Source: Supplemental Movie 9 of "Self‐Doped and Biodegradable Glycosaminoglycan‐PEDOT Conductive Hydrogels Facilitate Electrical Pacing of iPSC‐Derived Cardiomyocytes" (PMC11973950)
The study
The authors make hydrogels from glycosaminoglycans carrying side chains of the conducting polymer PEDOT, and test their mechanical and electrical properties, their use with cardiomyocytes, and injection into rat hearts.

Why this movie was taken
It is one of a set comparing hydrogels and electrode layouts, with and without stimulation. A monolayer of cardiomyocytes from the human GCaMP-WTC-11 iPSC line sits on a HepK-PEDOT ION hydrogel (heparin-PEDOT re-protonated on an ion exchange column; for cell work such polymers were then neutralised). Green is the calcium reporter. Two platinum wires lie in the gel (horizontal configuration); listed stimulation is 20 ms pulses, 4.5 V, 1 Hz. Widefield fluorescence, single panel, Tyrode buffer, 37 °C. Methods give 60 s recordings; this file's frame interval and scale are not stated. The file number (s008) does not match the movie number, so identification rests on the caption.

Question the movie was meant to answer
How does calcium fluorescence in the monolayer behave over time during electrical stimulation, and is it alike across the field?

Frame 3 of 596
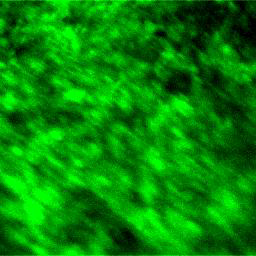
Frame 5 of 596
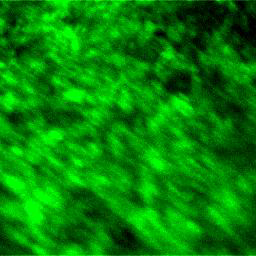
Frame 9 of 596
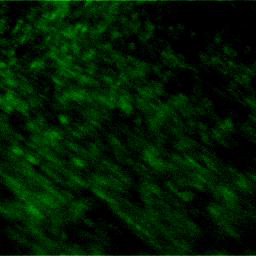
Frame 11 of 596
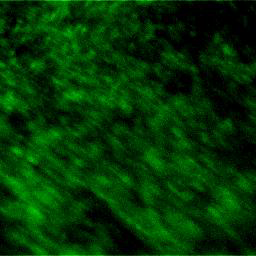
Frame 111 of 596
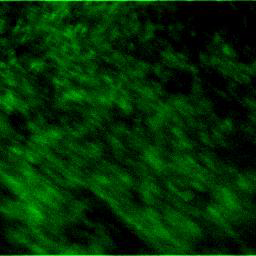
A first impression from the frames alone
Response delay grows before the first failure and resets after each pause. The measurements in the notes put the half-rise about 0.2 frame later between frames 111 and 231, early after each 2 s pause, and late again in the next beat 1 s later, often just before another skip. Delay that grows before failure is an established sign of excitation near threshold or of decremental conduction, and simple omission of pulses does not predict it. An added possibility is that a 2 s pause covers most of the roughly 2.4 s spontaneous cycle, so the pulse then meets cells already drifting toward threshold. A slower upstroke rather than a later onset could give the same half-rise shift.

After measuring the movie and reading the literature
Paced heart cells respond later before missing pulses
In one recording of human stem-cell-derived heart cells paced once a second, the calcium response came about 20-30 thousandths of a second later before the first missed beat and was early after all 11 two-second pauses, but only 4 of the 11 missed beats followed a late response.

What could not be tested comes first. There is no stimulus marker, voltage signal or view of the tissue at the wires, and at about 10 frames per second an upstroke has two or three points. Cause is therefore inferred. One test went against the claim: only 4 of 11 missed pulses follow a late response.

What is seen in this one movie is clear. Forty-nine responses keep to a 10-frame grid and 11 are missing. Response time is steady for about ten beats, then creeps later and accelerates: +0.03 frame at frame 111, +0.10 at 201, +0.22 at 231, just before the first miss. Noise is 0.005 frame. The shift survives baseline, bleaching and saturation checks, and three stimulated sibling movies hold a 10.000-frame period. All 11 beats after a pause are early. Seven are followed by another miss, four by a beat one second later, and all four of those are late.

The link to failure is partial. Among beats one second after another, 4 of 6 late ones precede a miss and 0 of 30 others do; the beats are not independent and the cut-off was chosen afterwards. Seven misses follow early beats, and two late beats recovered without a miss.

From 201 to 231 foot, peak and decay shift together, which favours later onset. From 111 to 201 the peak does not move, so that part is uncertain. The delay is not added within the field: the activation map is unchanged in every beat (at least 0.98).

I infer marginal capture with Wenckebach-like timing at a source outside or unresolved in the field, plus a slow change in excitability or stimulus. The protocol raised voltage only until pacing appeared, and Figure 4h places this group's threshold near the 4.5 V used. Decrement between wire and field, stimulus drift, and a contribution from the spontaneous cycle remain open.

One of four other stimulated movies gives a related case. Movie 5 creeps, then jumps to a later response with a different activation map, twice, without missing a beat; a synthetic shift does not change the map. The creep before its second jump is small. Movies 1, 3 and 11 show neither. A shared mechanism is untested.

The paper's text as read, Figure 4 and supplements do not report delay. The nearest opened paper shows growing stimulus delay in a paced patient. This is a known kind of behaviour in a new setting.

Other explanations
1. Decremental conduction within the imaged field: about 5%. Against: map correlation at least 0.98 in all beats tested, span not larger. Decrement outside the field is not excluded.
2. Slower upstroke instead of later onset: about 10-15%. For: slope model fits nearly as well; 10 frames/s gives 2-3 points per upstroke; 111-201 foot moves without the peak. Against: 201-231 and post-pause shifts carry peak and decay along.
3. Bleaching, baseline, saturation or frame-clock drift: about 3%. Against; three stimulated siblings hold a 10.000-frame period; reset 11/11.
4. Drift of pulse amplitude, electrode polarisation or bubbles as driver of the slow trend: about 20% as a contributor, untestable here; compatible with the best explanation. Drift of pulse timing alone: about 3%, since delay resets after every pause.
5. Post-pause beats early because cells are 2 s into a 2.4-2.5 s spontaneous cycle: about 30% to contribute, untested. For: baseline interval 24-25 frames. Ordinary recovery predicts the same early beat; no field-wide diastolic calcium rise until the frame before the upstroke, which does not exclude a silent voltage drift.
6. Spontaneous beats mistaken for captures: about 3%; 49/49 responses fall on the 10-frame grid.

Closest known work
Nearest opened: PMC9319595 (passages), a patient with a His-bundle lead whose stimulus-to-QRS time grew from 252 to 456 ms at 90/min, called a Wenckebach phenomenon. Same: stimulus-to-response time grows progressively in paced human cardiac tissue. Differs: attributed to the atrioventricular node, whole heart, no calcium imaging.
PMC5319764 (opened in passages): bidomain model, cathodal threshold falls with recovery. Differs: simulated paired pulses.
PMC6301915 (opened in passages): capture threshold depends on local tissue shape in rabbit ventricle. Differs: no progressive delay in passages read.
PMC7561267, PMC3590574: seen in search only, not opened.
Wenckebach timing in single cardiac cells and aggregates is recalled from memory; checks did not bring up an open paper, so it is a lead only.
Left as new: the pattern in 1 movie of a gel-paced human stem-cell sheet, and in 1 further movie a creep ending in a switch of activation map while beats stay 1:1. The searches are limited to titles and abstracts of open papers.

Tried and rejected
Frame-clock drift; bleaching, tail and saturation; within-field slowing; responses locked to missed pulses; delay as sole predictor of skips (4 of 11 only); duration of the preceding transient as predictor: half-falls 5.81-5.95 precede skips after 261, 431, 461 but 5.87 at 491 precedes capture, and 5.27 at 281 precedes a skip while 5.69 at 421 precedes capture. Movie 5 map switch as a frame-sampling effect: rejected by synthetic shifts.

